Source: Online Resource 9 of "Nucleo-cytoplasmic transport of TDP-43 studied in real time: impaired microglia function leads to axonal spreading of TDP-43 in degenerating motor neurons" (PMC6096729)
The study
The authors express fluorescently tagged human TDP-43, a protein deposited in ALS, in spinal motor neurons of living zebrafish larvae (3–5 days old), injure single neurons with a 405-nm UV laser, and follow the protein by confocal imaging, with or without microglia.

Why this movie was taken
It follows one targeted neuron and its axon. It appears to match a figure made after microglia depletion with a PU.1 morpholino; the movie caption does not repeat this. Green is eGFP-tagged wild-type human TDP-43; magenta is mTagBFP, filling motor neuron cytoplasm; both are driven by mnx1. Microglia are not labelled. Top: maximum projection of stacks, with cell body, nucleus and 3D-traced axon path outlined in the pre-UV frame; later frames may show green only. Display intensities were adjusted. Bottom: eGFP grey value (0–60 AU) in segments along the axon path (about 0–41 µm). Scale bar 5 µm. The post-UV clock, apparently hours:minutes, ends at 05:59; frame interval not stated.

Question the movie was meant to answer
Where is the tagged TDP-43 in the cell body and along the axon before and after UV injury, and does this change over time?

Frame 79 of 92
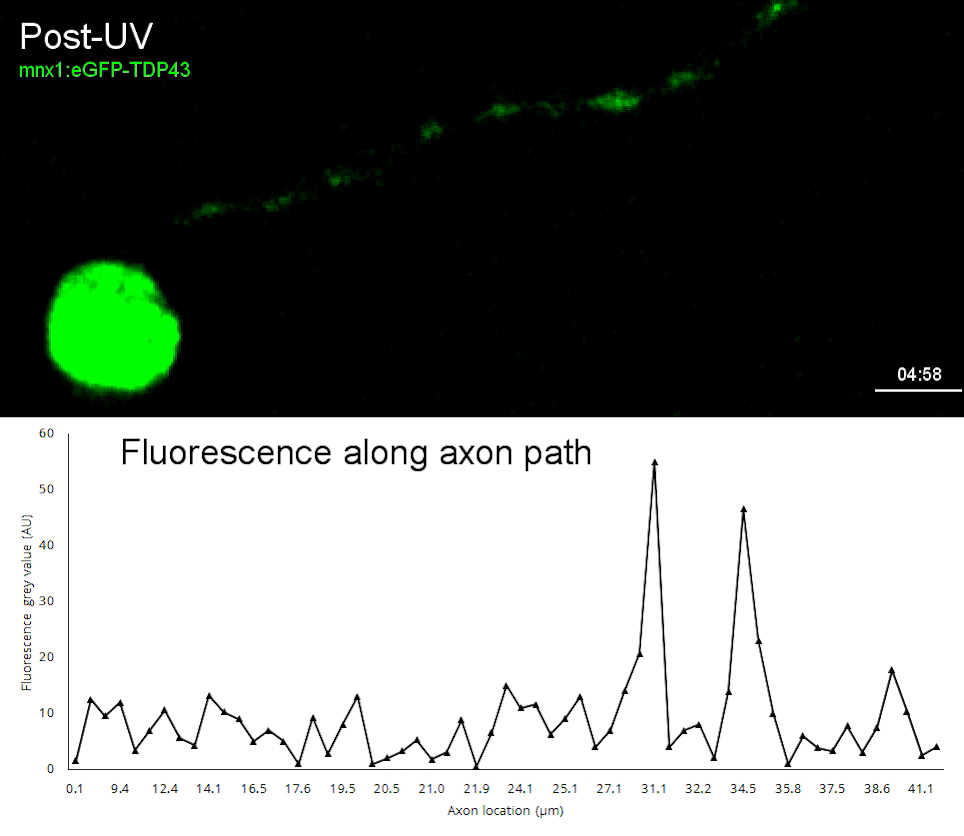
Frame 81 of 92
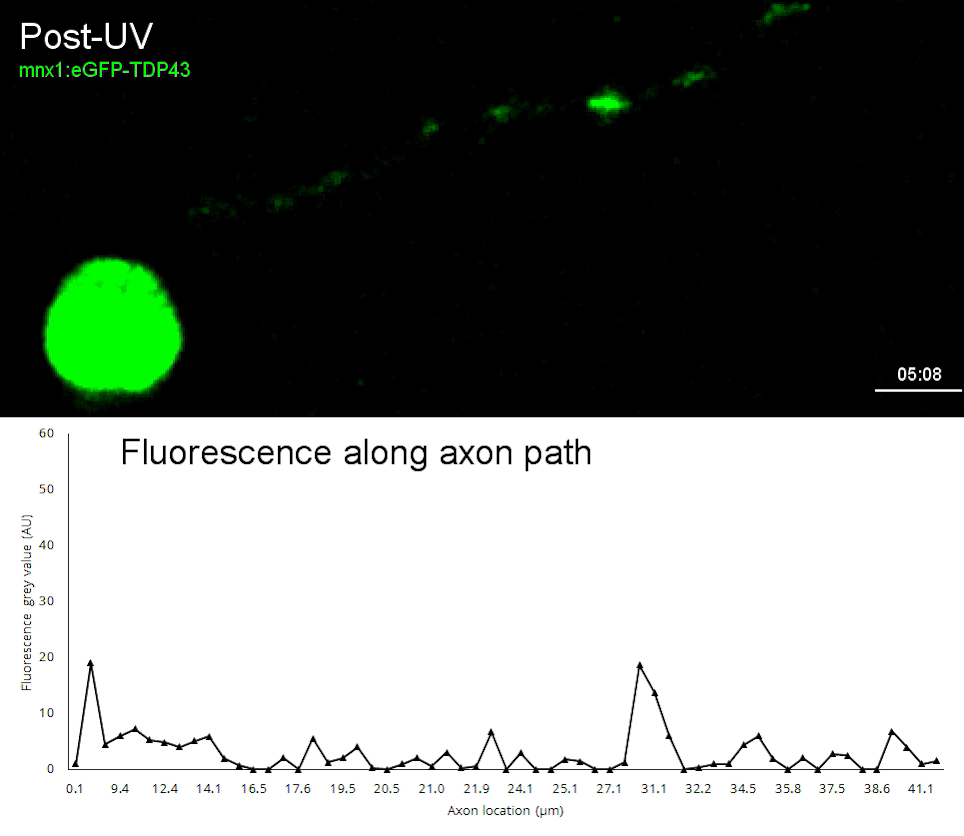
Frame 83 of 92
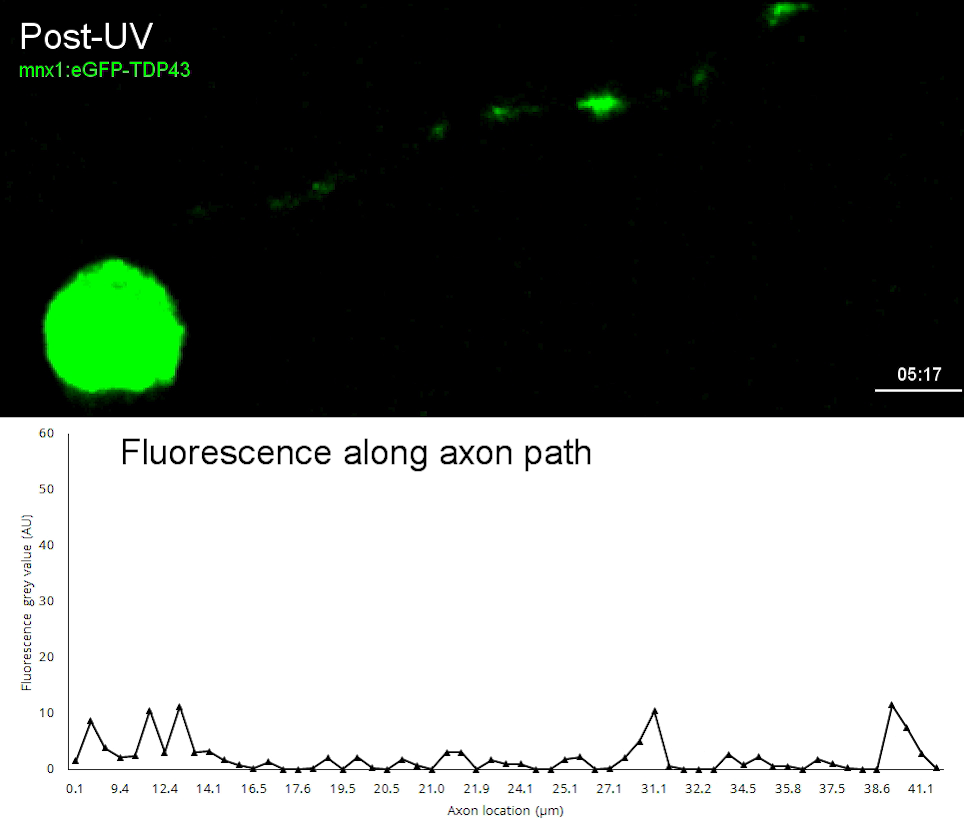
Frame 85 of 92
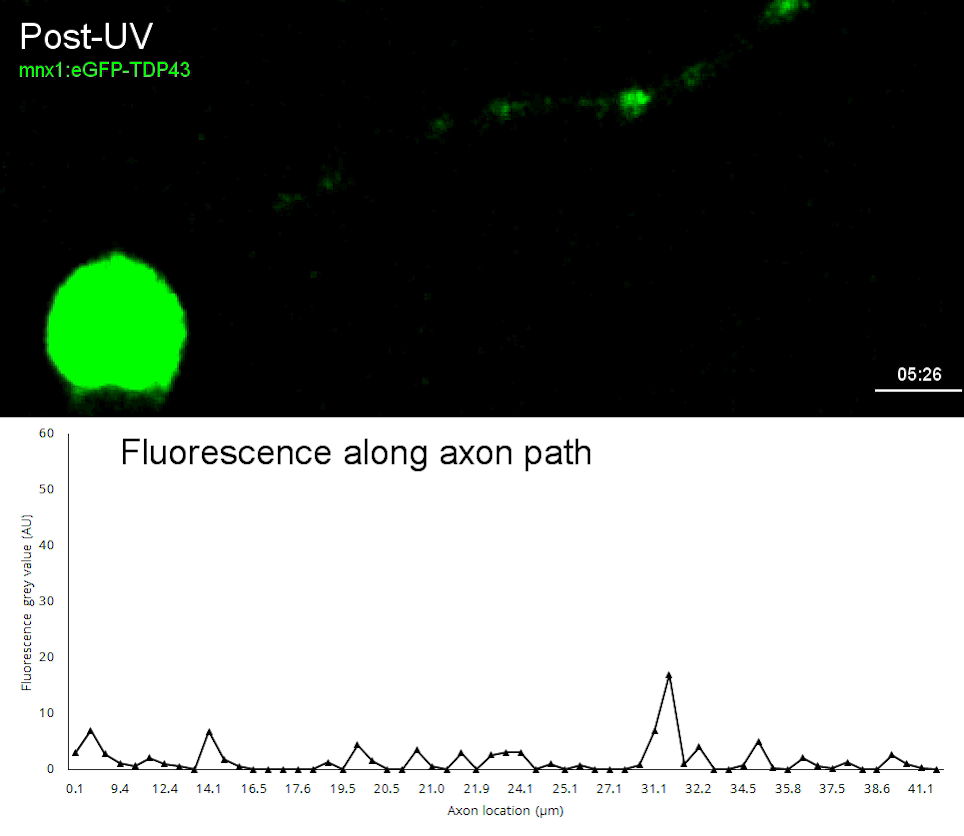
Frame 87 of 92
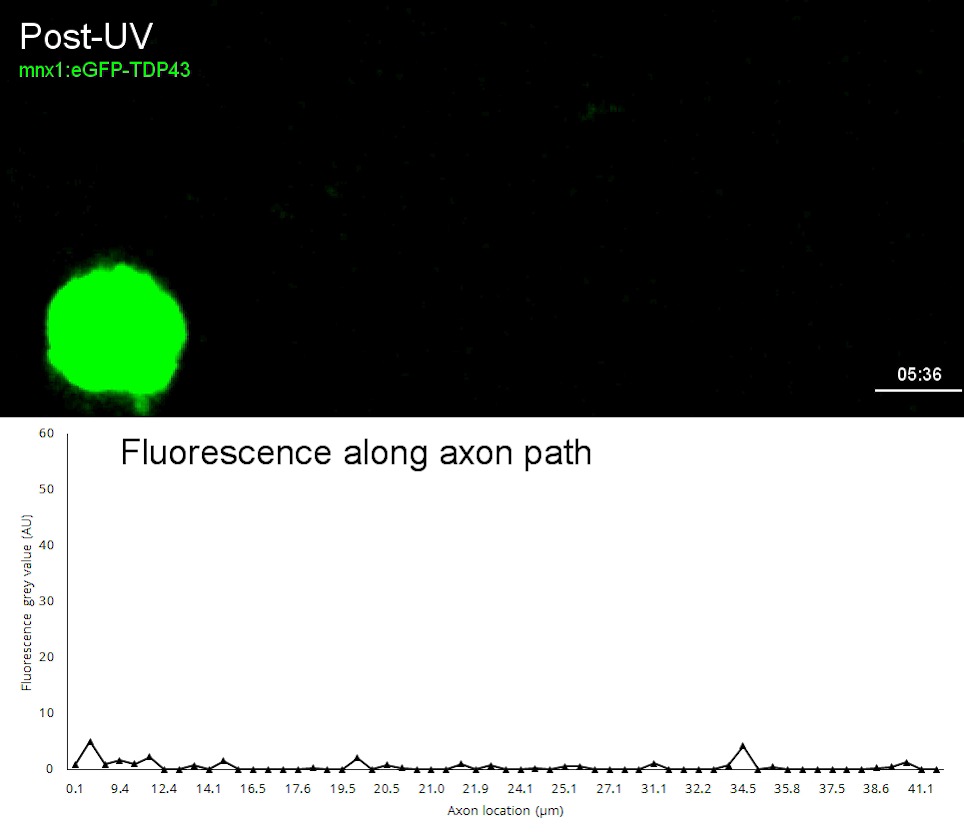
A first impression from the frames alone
Proximal axon clears outward while the adjoining soma stays saturated and distal beads persist. Seen: at 04:58 visible axonal signal starts a short way beyond the soma. By 05:17 this stretch is faint, and by 05:22-05:31 the nearest clear signal lies several micrometres farther out, while the soma is fully saturated and distal beads remain bright. A dark gap between soma and axon is present from the first filling. Inference: if the axon were still openly connected to a soma full of soluble TDP-43, the proximal part should stay filled. The emptying suggests that the axon base narrowed, sealed or broke, or that contents were pushed or transported distally. The axon may therefore have been functionally separated from the soma up to half an hour before either compartment emptied. This event is not explained by the background.

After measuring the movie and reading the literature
Dying neuron's axon empties first beside cell body
In one laser-injured zebrafish motor neuron, the tagged TDP-43 that had just spread into the axon faded first in the stretch next to the cell body, about 20 to 28 minutes before the rest of the axon went dark, but the movie cannot show whether the axon had been cut off from the cell body.

The test that would settle sealing, a redrawn trace through the raw stack with a membrane or mTagBFP label at the axon base, cannot be run on this display movie. What follows rests on one neuron.

After UV injury of this apparently microglia-depleted motor neuron, TDP-43 enters the axon at about 04:44-04:58. The stretch next to the soma then empties first. Measured in a band that follows the axon, signal 2-7 µm from the trace start falls below half by 05:08 and reaches noise by 05:26. Six of seven bins within 19.5 µm fall, against none of nine beyond. Summed proximal signal drops about six-fold while distal signal rises from 195,797 to 283,407, which argues against bleaching. It is not a clean wave. One proximal bin does not fall significantly, another rebounds, and a thin stretch at 14.5-17 µm empties before bins nearer the soma. The remaining axon goes dark in one 4.7-min step at 05:36, before the soma collapses at 05:50.

The best reading is that the axon fails from the soma outward. In Online Resource 8, one neuron, a membrane label shows the upper part of the axon vanishing over an hour before the bulb-ended remainder fragments. The same group described anterograde blebbing from the UV-targeted soma in 2015. The direction is therefore ordinary; what is left as new is one axon base, freshly filled with TDP-43, emptying between two bright compartments.

Sealing or severing is not shown. The dark gap at the base is poor evidence: protein crossed it, and Online Resource 6 has an equally dim neck beside a bright axonal bead. In that movie the base and neck later dim more than the bead while still visibly joined to the soma, so dimming near the soma need not mean disconnection. The saturated soma is a display effect; in Fig. 7b it dims as it swells, so weaker supply plus beading could drain the base. Depth drift also remains open: neighbouring cell bodies seen at 4h50 are largely gone at 5h26, and the authors' fixed-trace profile falls after 04:58 while the projected axon stays bright. The sharp fall in Fig. 7c may therefore understate how long TDP-43 stayed in the axon, which is inference.

The paper reports TDP-43 entry and, separately, axon fragmentation. Fig. 7b has no panel during most of the clearing, Fig. 7c averages over position, and the passages read do not mention proximal-first emptying. I score a confirmed observation, a partly supported interpretation, and a new case of a known kind.

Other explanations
1. Falling supply without sealing (about 0.2). For: Fig. 7b soma panels dim as the cell swells. Online Resource 6 gives some support: from frame 54 to 135 base signal goes 113 to 27, neck 49 to 19, axon bead 99 to 66, while soma and axon remain visibly joined. Against: the soma stays far brighter than the emptied axon.
2. Pearling alone (about 0.15). Contents gather in beads and thin stretches dim. For: the inter-bead stretch at 14.5-17 µm empties before bins nearer the soma. Against: the most proximal bead also goes to zero.
3. Depth or focus drift (about 0.15). For: dorsal neighbouring cell bodies seen in Fig. 7 biii are largely gone in biv; the authors' fixed-3D-trace signal falls after frame 79 while the projected axon stays bright; proximal values rebound at frame 85. Against: soma and distal axon stay in view to frame 86 and the loss is concentrated near the soma. Not excluded.
4. Distal displacement of contents: distal gains about 88,000 units while proximal loses about 51,000, so direction fits, but filling may continue and clipping forbids a mass balance.
5. Dark gap as proof of sealing: rejected. Protein entered across it, and Online Resource 6 has a neck of 9-16 against an axon bead of 89-124 in its first sampled frames.
6. Bleaching or display change: rejected, as distal signal rises under the same display.

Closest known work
Nearest opened: PMC4553390 (Morsch 2015, same group; relevant passages opened). UV-targeted zebrafish spinal neurons show anterograde axonal blebbing commencing at the soma, with AnnexinV first at the soma and then distally. Same: injury, organism, soma-to-distal order. Differs: no TDP-43. Left as new: only that a freshly TDP-43-filled proximal axon emptied while soma and distal axon stayed bright, in 1 neuron.
PMC6096729 (source; opened): axonal TDP-43 entry and axon fragmentation; not the order of emptying.
PMC549193 (Wallerian degeneration direction, mouse nerve; not opened, search result only): axon injury, not a dying soma.
PMC9856751 (neurite tearing near the soma in fly pruning; not opened, search result only): developmental.

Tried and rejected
Lateral motion: redrawn band, the loss survives. Bleaching and display: distal bins as internal control do not fall together. Clean outward front: not supported (rebounds; 14.5-17 µm empties early). Dark gap as evidence of sealing: rejected with Online Resource 6. mTagBFP continuity in Fig. 7b: unresolved, too faint. Depth drift: not excluded. Repeats in Online Resources 4, 5 and 7: no usable axon. The whole-axon fall at frame 87 cannot be separated from a depth shift.

